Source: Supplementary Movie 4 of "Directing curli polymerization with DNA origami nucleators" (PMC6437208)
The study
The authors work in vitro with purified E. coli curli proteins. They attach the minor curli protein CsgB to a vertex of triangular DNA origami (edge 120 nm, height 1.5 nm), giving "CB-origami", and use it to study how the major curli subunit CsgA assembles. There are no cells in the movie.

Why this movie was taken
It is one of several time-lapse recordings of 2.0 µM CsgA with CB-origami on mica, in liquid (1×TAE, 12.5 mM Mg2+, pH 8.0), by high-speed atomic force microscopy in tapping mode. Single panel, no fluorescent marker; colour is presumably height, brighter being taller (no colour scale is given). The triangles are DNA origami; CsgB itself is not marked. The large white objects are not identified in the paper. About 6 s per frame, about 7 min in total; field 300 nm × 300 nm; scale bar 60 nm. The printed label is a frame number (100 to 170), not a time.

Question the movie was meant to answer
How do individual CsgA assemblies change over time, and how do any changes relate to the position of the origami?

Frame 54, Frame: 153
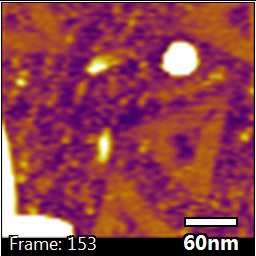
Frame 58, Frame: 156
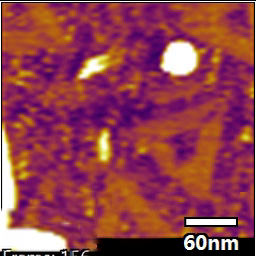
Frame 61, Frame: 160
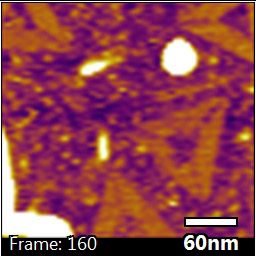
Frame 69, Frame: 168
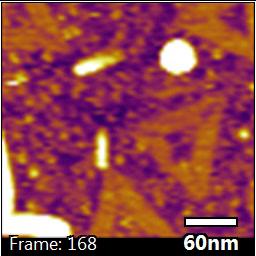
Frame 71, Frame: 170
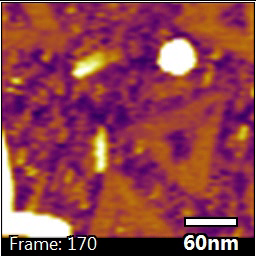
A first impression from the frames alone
Idle rod elongates abruptly, almost only at the end facing an origami vertex. Seen: the rod stays at about 34-40 nm for over 6 min, then lengthens to about 45 nm and about 50 nm in the last ~36 s. The far end barely moves once drift shared with the origami and round body is allowed for. The new tip arrives at the vertex. Known: the authors describe this movie as a typical arrival mode, and curli have been reported to have a fast and a slow end. Inference: the end switched from a non-accepting to an accepting state. The vertex may have helped, or may only be what the tip ran into. The movie stops during the burst, so it is unknown whether growth halts at the origami.

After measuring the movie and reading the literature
Resting curli rod restarts growth at one end
One short curli rod that had rested for about two and a half minutes lengthened by about 13 nm at one end in its last half minute, reaching a DNA-origami corner; the paper already describes such stop-and-go arrivals, and whether the corner had any part in the restart could not be tested.

Curli fibrils lengthen by adding CsgA at their ends. Did a resting rod wake up at the end facing a DNA-origami corner, and did that corner matter? The second question could not be tested: no control without CsgB was supplied, the CsgB-bearing corner is unmarked, and the movie ends before capture can be judged.

The burst is real in the one rod concerned. Against three of three landmarks, the corner-facing end held still in frames 41-65 and then advanced about 13 nm by frames 69-71, at about 0.4 nm/s, while the opposite end did not extend. A reference object did not enlarge until the final frame, and damaged video frames came earlier. The start is frame 66, not 63.

Two parts of the description need correcting. The rod was not idle for six minutes: the same end had probably stepped 5-6 nm around frames 33-40, although the rod was also tilting and brightening then. And growth was probably not always confined to that end. Movie 4 is a crop of Movie 5, as is Movie 3, so Movie 5 shows the rod's birth near label 87. In its first minute or so the upper end moved 8-9 nm away from the corner while the lower end moved about 8 nm. That is only two pixels against one landmark, so it is modest evidence.

Movies 3, 4 and 5 are therefore one experiment, and there is no independent repeat. Of 16 bright components kymographed in Movie 5, I followed four with a rest and one-sided restart: two end beside a vertex, two approach origami sides, and none is a clean restart into open mica. The neighbouring rod's mica-facing end moved only about 5 nm, noisily. These counts neither establish nor exclude a role for the vertex; in a field crowded with origami, chance meetings are expected, but I did not calculate how often.

The paper already reports the main ingredients: arrival at vertices, stop-and-go growth, and step sizes and rates that this event fits. A reviewer raised accidental bumping and the authors conceded they could not rule it out. Unequal growth of curli ends is published, and switching between growing and resting ends has been proposed for another amyloid.

Verdict: the final one-sided step is confirmed; 'idle' is not, and 'almost only one end' is doubtful over the rod's life. End switching is inferred and a role for the vertex is undemonstrated. This is an ordinary event already covered by the source paper.

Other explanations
(1) CsgB at the vertex triggers or speeds growth (authors' arrival mode): about 16%. For: burst faces a vertex; rate close to their arrival mode; rod 20 similar (2 of 4 restarts). Against: the CsgB-bearing vertex is not visible; 2 of 4 restarts approach origami sides; no capture seen. Untested.
(2) Fixed fibre polarity alone, fast end facing the vertex by chance: about 6%. For: published unequal ends. Against: early movement of the upper end (modest evidence).
(3) Imaging artefact: about 2%. Against: 3 of 3 anchors agree, one end only, round body not enlarged until the last frame, codec damage earlier.
(4) A pre-formed fragment joins the end: about 1%. The frame-68 jump allows it; no fragment seen; not excluded at 6 s per frame.

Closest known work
Nearest, opened: PMC6437208 (source). Same: stop-and-go arrival at CB-origami. Different: no end-by-end history of this rod in what I read; that history (one rod) is all that is left as new. PMC10192328 (opened): CsgA extends from both ends with markedly different kinetics; R15.5 slow and fast poles 0.8 and 4.5 nm/s; no origami. PMC12912973 (opened): RolA rodlets alternate growth and pause at both ends, read as two end states; different protein. PMC9268375 (opened): review, cites the single-fibre CsgA work only. Sleutel et al. 2017 (Nat Chem Biol), the primary CsgA HS-AFM study: not opened, known only through these papers.

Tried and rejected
Drift: rejected by three anchors. Tip broadening or rescaling: rod brightening and widening may inflate the slow length gain in frames 1-40, but not the one-sided burst. Codec damage: precedes the burst. Movies 3 and 5 as replicates: rejected, same recording. Rod 27 as a clean open-mica burst: rejected, its tip (about -26 to -73 nm, labels 108-130) approaches an origami at the field edge. Rod 12 (+6 to +24 nm, labels 149-155): also approaches an origami side. Second Movie 4 rod as a strong open-mica control: downgraded, only about 5 nm and noisy. Automated lengths of merged rods (2, 7, 9, 19, 27) not used. Exact tip-to-apex distance: apex too faint to place better than several nm, so contact is not shown. Failed scripts: checks, both redone.

